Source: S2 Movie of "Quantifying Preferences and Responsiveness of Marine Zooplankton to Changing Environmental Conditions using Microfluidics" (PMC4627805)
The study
The authors put small swimming marine animals in a microfluidic chamber where streams of different water flow side by side without convective mixing. The animals can move freely between streams, and their positions and movements are tracked.

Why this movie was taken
It tests the portable version of the set-up, used at marine stations in France, with water carrying predator 'smell'. Freshly collected Platynereis (a marine annelid; nectochaete larvae according to the supplementary figure legend) are in one chamber with two kinds of water: natural sea water (left, per the caption) and water from a sea bass tank (right). Each stream was 4.5 mm wide. There is no fluorescent marker; the animals are seen directly with a USB microscope. The field of view is said to cover the entire device. For this platform, images were captured every second; no clock or scale bar is printed, the playback speed is not stated, and many frames of the file are repeats. Establishing the streams takes some time, and the movie may include that period.

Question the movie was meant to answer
How do the animals move and distribute themselves between the two kinds of water over time?

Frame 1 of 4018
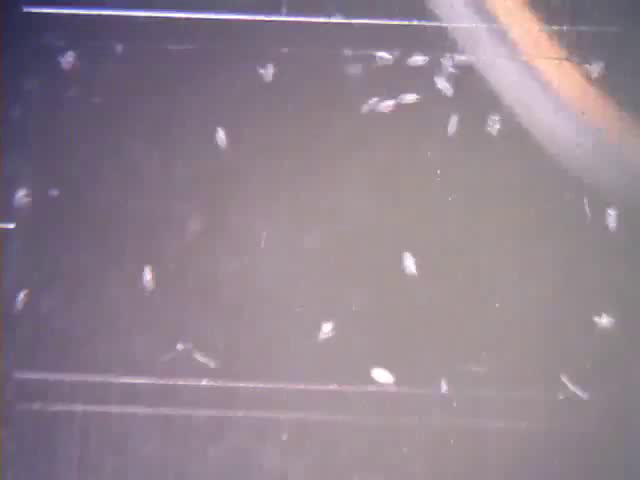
These are Platynereis nectochaetes, three-segmented annelid larvae that swim with bands of beating cilia and steer by bending the trunk with their muscles. From other work, each segment carries bristled parapodia that lie flat during swimming, spread outward to brake, and step out of phase for crawling (PMC3027123). Nectochaetes also have eyes, and early juveniles of about six days smell with antennae, palps, nuchal organs and tentacular cirri (PMC6223215). Antennae and palps grow out only late in the nectochaete stage (PMC3027123), so how much odour these larvae can detect depends on their age, which is not given.

The experiment lays natural sea water beside sea bass water. With little mixing, the odour boundary should stay sharp, and a larva crossing it meets an abrupt chemical change. Avoidance could appear as turning at the boundary, faster swimming, or slow depletion of the bass side.

About twenty larvae are in view, some as smooth ovals and others with side projections that are probably parapodia and bristles. They are scattered but uneven: more lie in the half the caption assigns to bass water, with a loose group along the chamber wall near the tubing. That is not yet a preference, because the boundary is invisible, the streams may not be established, and loading, flow, walls or light could gather larvae there. One frame cannot show which larvae are swimming; this is only the starting distribution.

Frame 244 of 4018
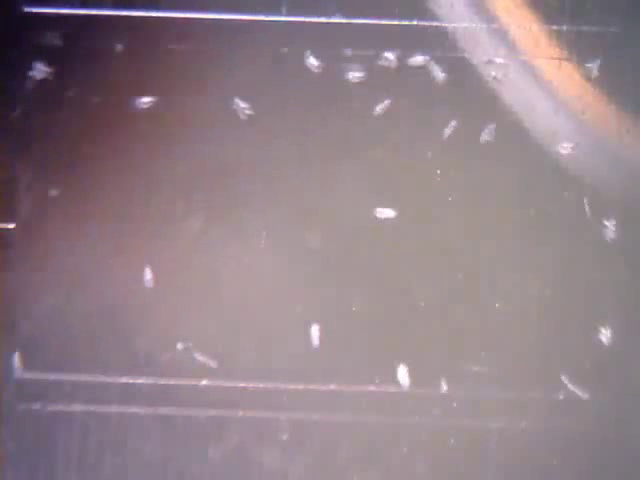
The larvae are mostly repositioning and turning, with a few travelling. Two near the centre of the upper wall show the contrast: one swings round and drifts about two body lengths, while its neighbour heads steadily three or four body lengths toward the sea-water side. The touching trio in the loose wall group breaks up, and one member glides some four body lengths along the upper wall to the nominal midline. A mid-chamber larva turns nearly broadside while moving about two body lengths, and one in the sea-water half does not move at all. Directions differ, so stream flow alone cannot be carrying them; ciliary swimming plus trunk bending is the likely cause.

The larva travelling through the sea-water half changes from a smooth oval to an outline with projections, probably because its parapodia and bristles spread or it rolled. Early on, another larva glides along the sea-water side wall into the lower corner and stops there, as wall-following or contact would produce.

Roughly two-thirds of the larvae still lie on the nominal bass side. That is no clear avoidance, and the boundary may not yet exist. The late shading on the sea-water side may be a lighting change, which could itself affect these light-sensitive larvae.

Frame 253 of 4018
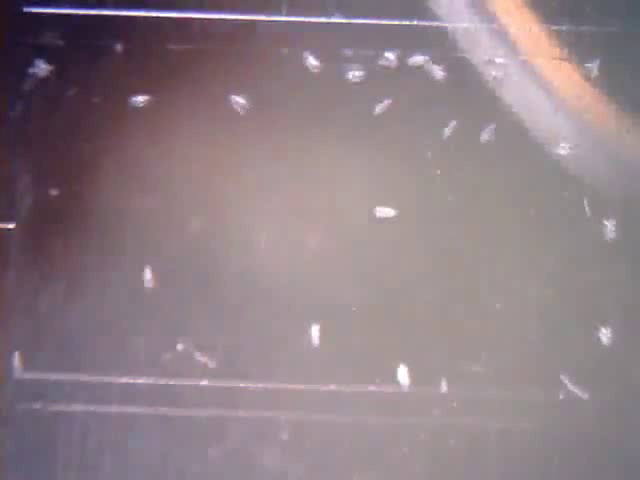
The larvae almost hold their places over this short interval, which may span only a few captured images because many frames are repeats. The clearest movers are two larvae below the upper wall in the sea-water half: each shifts by a fraction of a body length, in roughly the same direction, and one of them also changes its outline slightly. In the wall group, one larva swings a little against its neighbour. Slow ciliary swimming or small trunk bends could explain these shifts. Local drift is also possible for the first two, but the larvae elsewhere stay put, so no strong flow is sweeping the whole chamber.

The stationary larvae are probably resting on or touching a surface, although beating cilia could not be resolved here. The shading over the sea-water half shifts without any obvious startle or collective turn, but this is too brief to rule out a light response. The distribution is unchanged, so there is still no evidence of a response to bass odour.

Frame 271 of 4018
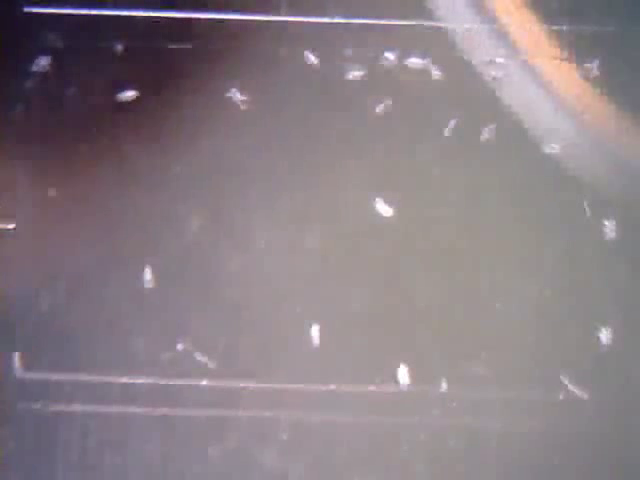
Individual larvae keep reorienting and creeping while most of the group rests. The larva just on the nominal bass side of mid-chamber swings from nearly crosswise to oblique without leaving its spot. Its length hardly changes, so the whole body pivots, probably through uneven ciliary thrust or a slight trunk bend. Two others glide steadily about half a body length toward the sea-water side, one already in the sea-water half and the other beside the tubing. The streams should run along their shared boundary, so this crosswise movement is probably ciliary swimming rather than stream flow.

A larva below the upper wall repeatedly changes between a compact and a branched outline while barely moving, so it is probably spreading and folding its parapodia, or rolling.

The shading over the sea-water half is clearly shifting, yet no collective turn accompanies it. Two short moves in the same direction are too few to show odour avoidance, and the overall distribution is unchanged.

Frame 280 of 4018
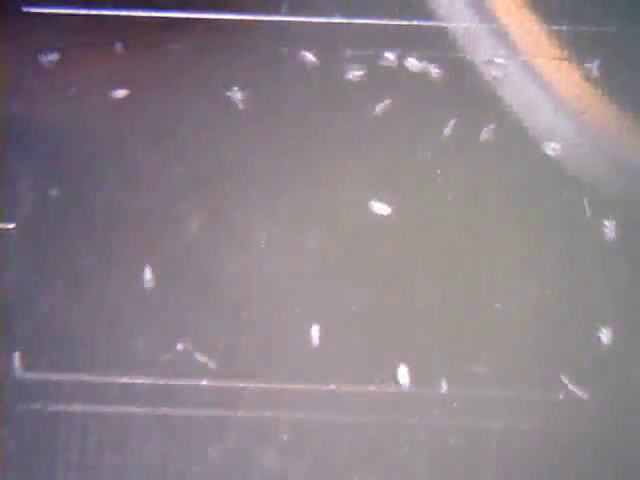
The larvae still show scattered individual activity, with no shared response. Near the upper corner of the sea-water half, two neighbours creep in opposite directions: one moves away from the side wall while the other glides a fraction of a body length toward it. That makes a common local drift less likely here and favours self-propulsion, probably by cilia.

The mid-chamber larva swings part of the way back toward crosswise with no change in length, so it is pivoting to and fro rather than starting a swim. The larva with the changing outline spreads into a cross shape almost in place, consistent with parapodia opening or a roll.

Larvae in the lower part of the chamber and along the far bass-side edge hold position, so activity is patchy within both halves. The shadow over the sea-water side lifts without an obvious startle. No larva clearly changes sides, so odour avoidance remains unsupported.

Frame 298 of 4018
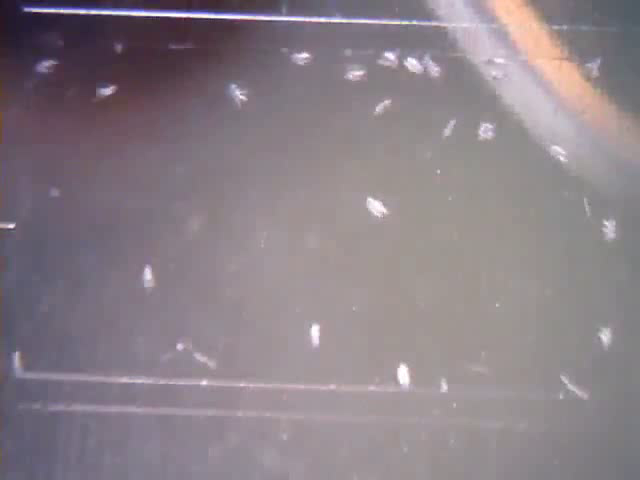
One larva from the wall group now slips across the nominal midline into sea water. It had been resting at the boundary since leaving the touching trio, and it moves nearly a body length along the upper wall as it turns almost crosswise, with no visible hesitation. This is the first crossing, but a single slow mover hugging a wall cannot separate odour avoidance from exploration.

Other larvae on both sides become briefly more active, mostly turning and changing posture. In the sea-water half, the glider near the upper corner keeps going toward the side wall by about a body length, while a larva at the tubing edge slips a fraction of a body length the other way, deeper into the bass side. These opposed moves again favour ciliary self-propulsion over bulk flow.

The larva below mid-tubing changes from a faint, slender outline to a compact, spiky rosette without leaving its place, probably by curling or rolling with its bristles splayed. The mid-chamber larva swings oblique again.

Most changes appear in one step, probably because repeated frames hide the motion between captures, so they need not be a synchronized startle. The sea-water shadow deepens at that step, but unshaded larvae move too, and several elsewhere stay still.

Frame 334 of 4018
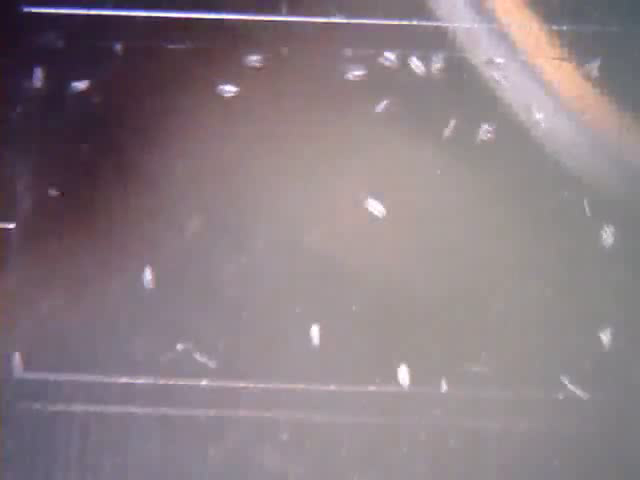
Several larvae near the upper wall now travel, and most head toward the sea-water side. The wall-group larva that has just crossed the nominal midline covers about two body lengths deeper into sea water, moving faster late in the interval. A neighbour nearer the side wall glides a little over one, and the larva by the tubing reverses its earlier slip, moving nearly two body lengths obliquely toward the upper wall and the sea-water side.

Steady progress with little change of outline fits ciliary gliding. Neighbours that stay put argue against flow sweeping the chamber, although they could be holding onto a surface while free larvae drift. The corner larva spreads into a ragged cluster, then realigns along the side wall, probably after a roll or trunk bend.

The shared heading could suggest bass-odour avoidance, and one of the movers did come from the bass side, but a single crossing is thin evidence. The sea-water shadow also spreads, and three-day Platynereis larvae swim either toward or away from light in other studies (PMC4059887), so phototaxis competes. The lower larvae barely move.

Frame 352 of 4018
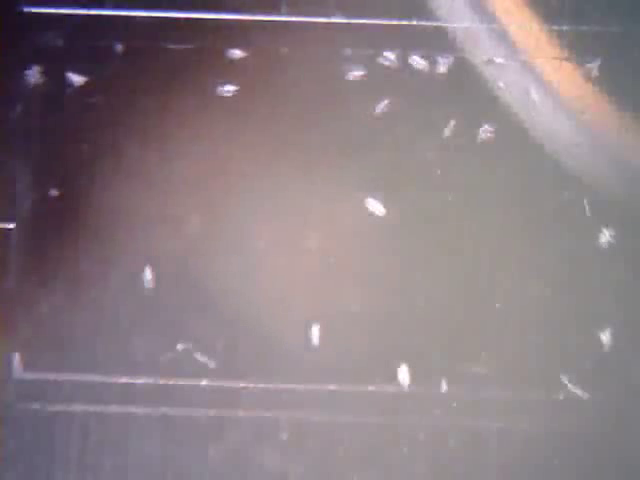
The larvae's brief shared movement toward the sea-water side breaks up into individual behaviour. One larva near the upper wall in the sea-water half glides steadily about one body length farther that way and closer to the wall, while its close neighbour stays put. At the edge of the wall group, another larva slips a fraction of a body length the opposite way, toward the tubing. This weakens the idea of a collective response to odour or light; ciliary gliding by a few animals remains the simplest explanation.

Elsewhere the larvae change posture in place. The corner larva goes from slender to a ragged cluster again, its neighbour becomes wedge-shaped, and one along the far bass-side edge opens into a star, probably by rolling, bending or spreading parapodia and bristles. Such changes occur in both halves, so they do not track one water type.

The lower larvae remain still, and no larva clearly changes sides, so odour avoidance is still unsupported.

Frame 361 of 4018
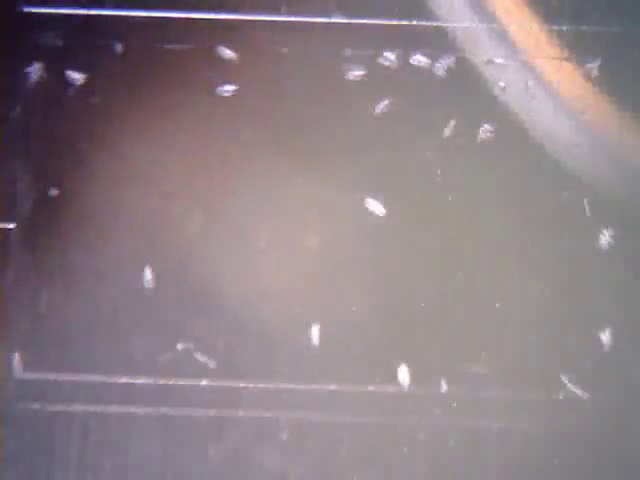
The larvae settle back into mostly local posture changes, and only one makes appreciable headway. The glider near the upper wall in the sea-water half, which came from the wall group, advances a fraction of a body length in the same direction, swings oblique in the same early step, then holds its place. A trunk bend or uneven ciliary thrust probably turned it. Its close neighbour stays put, again arguing against local flow carrying both.

In the nominal bass half, the star-shaped larva below the wall group keeps its spiky outline in place, while one wall-group member tilts and spreads. Parapodial movement, rolling or trunk bending could explain the second. Larvae in the sea-water corner also shift their outlines slightly, so this activity still does not follow one water type.

The mid-chamber and lower larvae remain still. The shading over the sea-water half recedes a little without a shared turn, and no larva changes sides, so neither a light response nor odour avoidance gains support.

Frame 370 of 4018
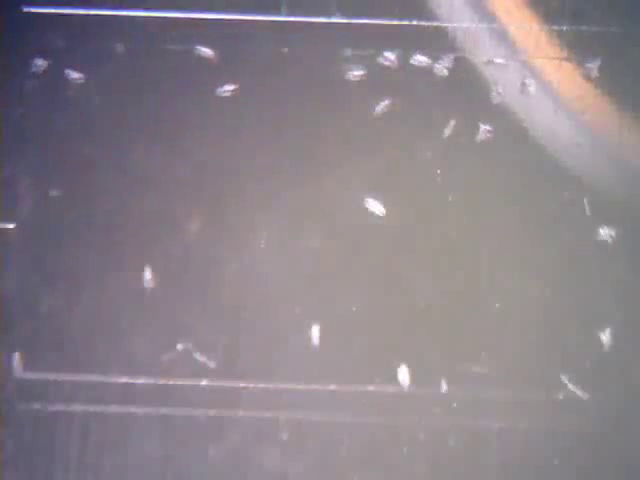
Most larvae hold their places while one resumes swimming. The glider near the upper wall in the sea-water half, which had paused, advances a little under one body length farther in the same direction, with little change in posture. Its close neighbour again stays put, so ciliary propulsion explains the move better than local flow, unless the neighbour is attached.

Elsewhere, the activity is postural and occurs in both halves. The larva along the far bass-side edge flattens from a star into a more compact outline, while the star-shaped larva below the wall group simply stays spread. The ragged corner larva draws in and shifts slightly away from the side wall. Reversible parapodial spreading, rolling or trunk bending would fit.

The sea-water shadow lifts almost completely, yet the glider keeps its heading and no group turn or startle follows. One larva over so short a time is weak evidence against a light response. None changes sides, so the distribution still shows no odour preference.

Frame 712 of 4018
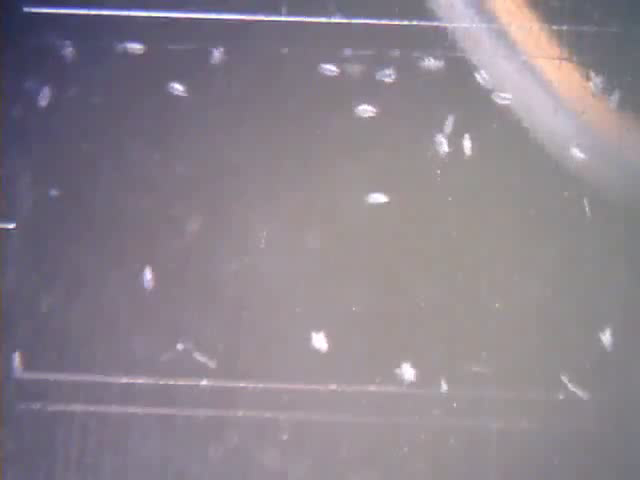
The larvae move from mostly local posture changes to real excursions. One wall-group larva reaches the nominal midline in mid-chamber, curves round and swims about eight body lengths back through the bass side to the star-shaped larva near the tubing. Its turn at the midline could be a response to an odour boundary, but it leads back into bass water, the opposite of avoidance.

As it passes close by, the long-stationary mid-chamber larva swings crosswise. Contact or the swimmer's wake may have disturbed it, though coincidence is possible.

The sea-water half has its own swimmer: a larva comes in from the side wall as a slender oval, travels many body lengths to a neighbour in open chamber, touches it, and moves on toward the upper wall. Along the far bass-side edge, another glides steadily several body lengths toward the upper wall, while the one below it stays put, which favours ciliary swimming over a uniform current.

The larva that crossed earlier continues along the upper wall and rests well inside sea water. Late on, two lower larvae that had been still become spiky rosettes almost in place, so they were resting, not inert. Most larvae remain on the bass side, with no evident avoidance.

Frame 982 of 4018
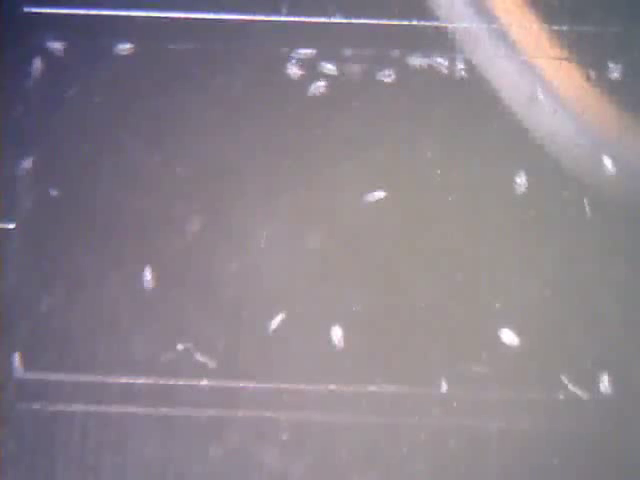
Larvae leave resting spots on both sides, and one makes the longest crossing of the nominal midline so far. It leaves the trio near the tubing, swims obliquely through the bass half past the mid-chamber larva, and enters the sea-water half, slowing late. The crossing could be odour avoidance, but ordinary ciliary exploration fits too, because the boundary is unseen and other larvae do the opposite. One of the lower rosettes smooths into an oval and glides about four body lengths deeper into the bass side, speeding up on the way. Probably its parapodia fold flat as its cilia take over propulsion, as nectochaetes do to streamline themselves (PMC3027123).

Another larva glides down the far bass-side edge into the lower bass corner and comes to rest, so one animal settles in bass water as another leaves it.

Along the upper wall, a larva from the sea-water half travels to near the midline while others arrive from the bass half, making a loose cluster. Two trio members also join larvae at that wall. Arrivals from both sides fit wall-following or resting on contact better than a chemical preference. Most larvae still lie on the bass side, so these trips do not establish avoidance.

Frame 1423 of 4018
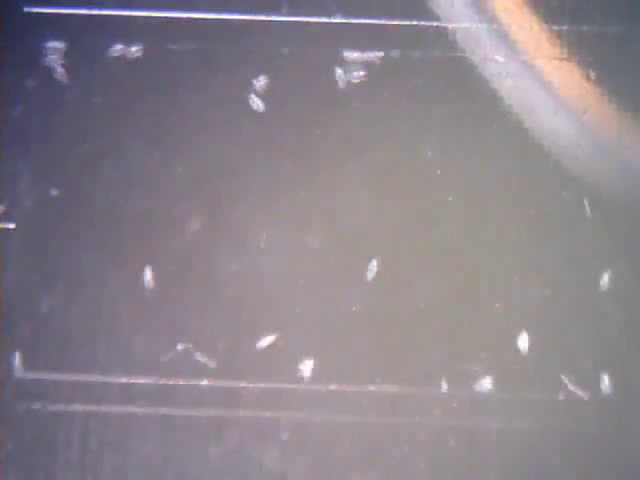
The larvae near the upper wall shift steadily toward the sea-water side. One leaves the loose cluster early and glides along the wall to a larva near the sea-water corner, while another follows the side wall up into that corner. The rest of the cluster contracts and moves the same way, and late on a pair splits off well into the sea-water half. The two halves are now close to balanced, with some animals possibly hidden by the tubing.

This is the first redistribution consistent with bass-odour avoidance, but the corner they gather in is also shaded, so movement away from light or wall-following fits equally well.

Larvae away from that wall head elsewhere. The mid-chamber larva slowly turns lengthwise, then swims about three body lengths toward the lower wall. Another swims a long curve to that wall with a ragged outline, so parapodia may be spread or paddling during ciliary swimming. Both stay in nominal bass water, weakening the case for general avoidance.

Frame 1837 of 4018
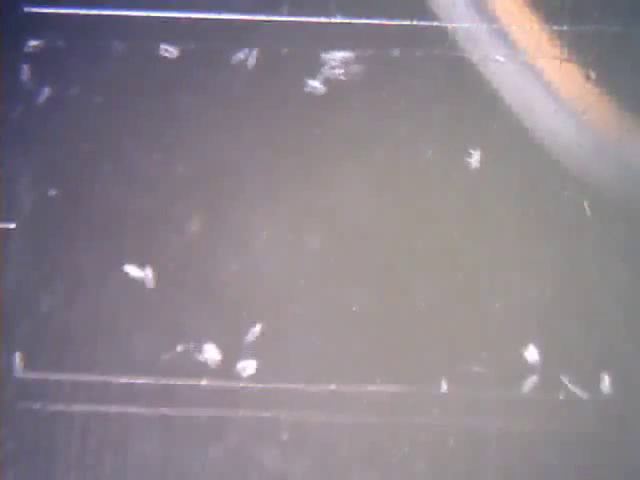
The larvae now cross from nominal bass water into sea water in separate parts of the chamber. One glides steadily along the lower wall for about nine body lengths, slowing only as it joins others on the sea-water side. Another, resting on the bass side of mid-chamber, opens into a spiky rosette, then becomes a smooth oval and swims obliquely to a larva near the upper wall. This repeats the earlier rosette-to-glide sequence, probably parapodia folding as cilia take over.

The distribution now favours sea water, with several animals clustered near the midline. That strengthens the case for bass-odour avoidance, and crossings far from the shaded corner weaken shade-seeking there as the whole explanation, although a broader light gradient remains.

Avoidance is not uniform. One larva emerges from beside the tubing and lingers in bass water, and another swims down the far bass-side edge and settles in the lower bass corner, where one already rests. A larva from the shaded corner swims down the sea-water side and stops against a resting neighbour, so contact may also hold larvae in place.

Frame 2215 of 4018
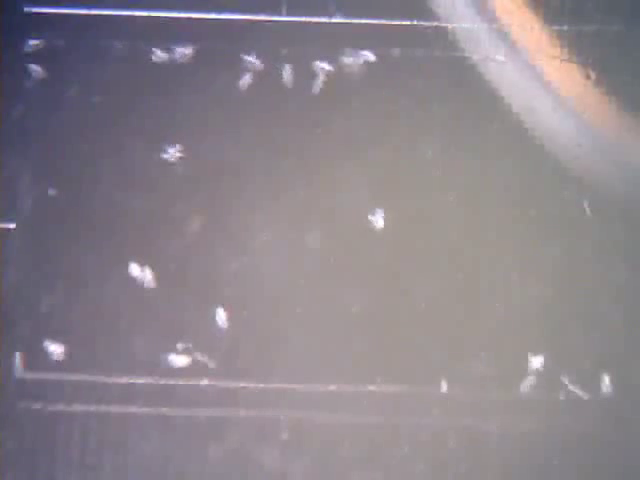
The larvae mostly redistribute within the sea-water side, which still holds the majority. One leaves the trio along the lower wall and glides about six body lengths toward the side wall, apparently by ciliary swimming. Another moves into the spot it left, beside a fine strand. A third larva moves quickly from near the side wall into mid-chamber, then stays there with a spiky outline, probably with its parapodia spread, while the pair below it remains in contact.

The cluster near the midline breaks up in both directions. One member moves along the upper wall into sea water and joins a pair there, while another circles out into bass water and rejoins larvae at the wall on that side. The rest straddle the nominal boundary, so these animals are not clearly repelled there. Late on, a larva leaves the shaded corner along the upper wall and joins a resting neighbour. That weakens shade-seeking, while contact and wall-following remain plausible.

The larva from beside the tubing advances about five body lengths toward the midline, staying ragged. Its slow, steady progress could be parapodial crawling or weak ciliary swimming. One short crossing and one opposite excursion neither strengthen nor exclude avoidance.

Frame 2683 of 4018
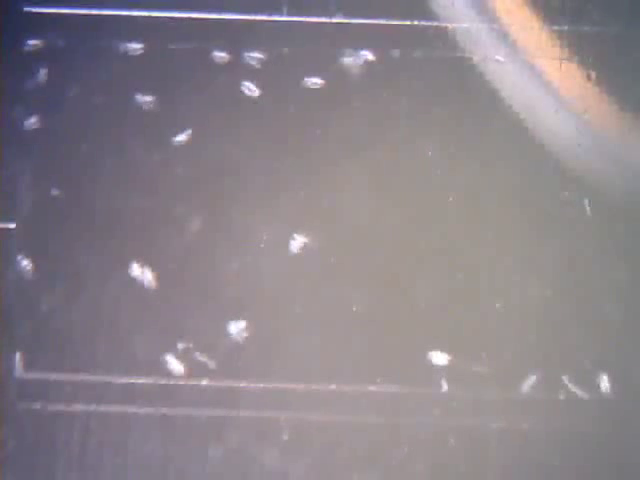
The larvae empty most of the nominal bass side. The ragged larva that had been advancing from beside the tubing crosses the midline, then slows just inside sea water. Its outline stays spiky throughout, so it probably crawls on its parapodia or swims weakly. One of a pair at the boundary near the upper wall also moves off into sea water, while its partner stays on the midline. Another leaves the lower bass corner, glides about four body lengths along the wall toward sea water, then pauses while bending and spreading. These moves fit bass-odour avoidance, although no larva turns sharply at the boundary.

Contact does not hold the others for long. Along the upper wall, pairs loosen, several larvae gather briefly on the sea-water side, then scatter, one swimming to the side wall. The mid-chamber rosette folds to an oval but hardly travels, so folding need not launch a swim.

Two larvae that swam into the lower bass corner earlier stay there without moving, beside a fine strand that has lain there from the start. They may be settled, insensitive to the odour or unhealthy; either way avoidance is incomplete.

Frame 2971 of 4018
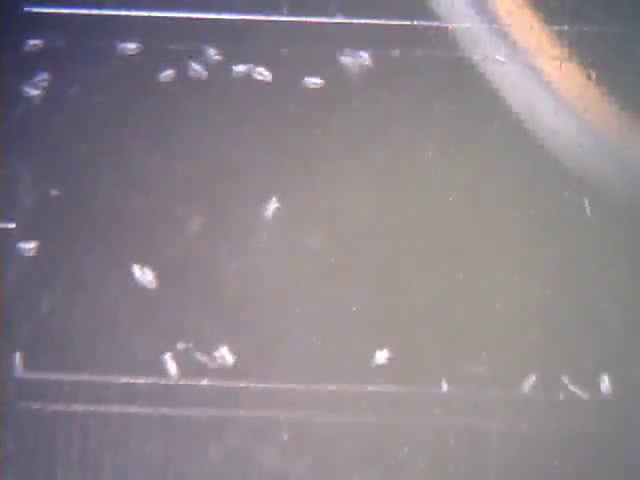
The larvae remain overwhelmingly in nominal sea water, and none clearly returns deep into bass water. The one active larva in the lower bass half keeps its place at first, then advances about two to three body lengths along the wall toward sea water at a steady pace, staying ragged. Parapodial crawling or weak ciliary swimming could drive it. It starts well inside the bass stream, where an even odour would give no direction, so odour may simply make larvae leave rest, while wall-following or a light gradient sets the heading.

Within sea water, the larvae regroup. One turns in place, smooths into an oval and glides to a resting neighbour; another rises to the upper wall, and a side-wall larva joins its neighbour late. Contact or attraction to walls may add to any odour effect.

A pair still rests near the midline on the bass side, and the two larvae in the lower bass corner do not stir, so avoidance is incomplete.

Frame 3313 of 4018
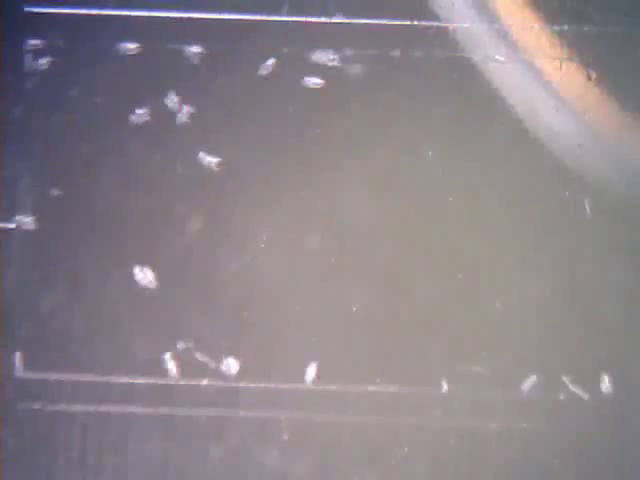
The nominal bass half loses its last active larva, leaving only the two immobile ones in the lower corner. The mover continues along the lower wall for about three body lengths, mostly as a smoother oval, and reaches the nominal midline. It pauses midway and briefly bunches up late on, so it probably alternates ciliary gliding with trunk or parapodial movements. The resting pair by the upper wall also shifts about one body length, late, to the midline. This strengthens the case for bass-odour avoidance among larvae that move at all, but the bass half is also brighter, so a response to light still fits.

Within sea water, three larvae leave the upper-wall group and creep into open chamber with spread, changing outlines, suggesting parapodial crawling. They stay close, though one swings away to the side. The ragged mid-chamber larva advances obliquely toward them, stalling once in a cross shape. These opposed headings argue against a common current, and leaving the wall shows that wall attraction does not hold every animal.

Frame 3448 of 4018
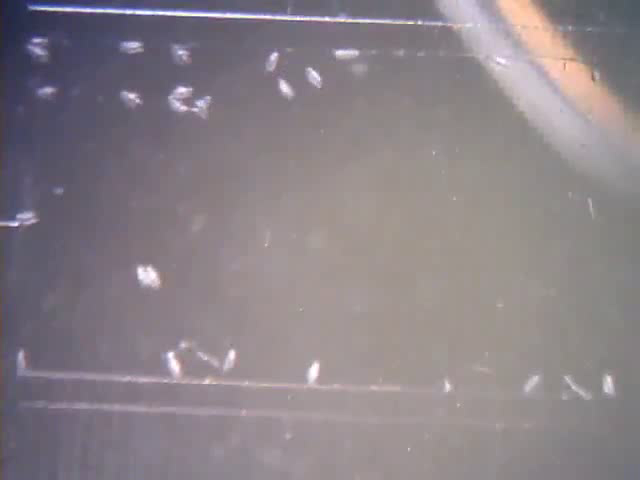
The larvae stay in nominal sea water but keep regrouping there. The ragged swimmer that was advancing obliquely continues for about two body lengths, reaches the pair in open chamber and ends against them in a loose ring. Its outline stays spread, fitting parapodial crawling or weak ciliary swimming. Touch or attraction could hold the group, although they may simply have met.

By the upper wall at the midline, one larva separates from a partner, slips past a resting neighbour and glides into sea water, smoothing into an oval as it goes, then turns away from the wall. The partner shifts the other way and flattens along the wall about a body length inside the bass side, so the boundary shows no sharp repulsion. In the shaded corner, a larva creeps out along the side wall while another draws in, so shade does not fix their positions.

The lower-wall rosette folds early into a slender oval without leaving, again showing that folding need not launch swimming. No larva goes deep into bass water: the bias persists, but odour and light remain unseparated.

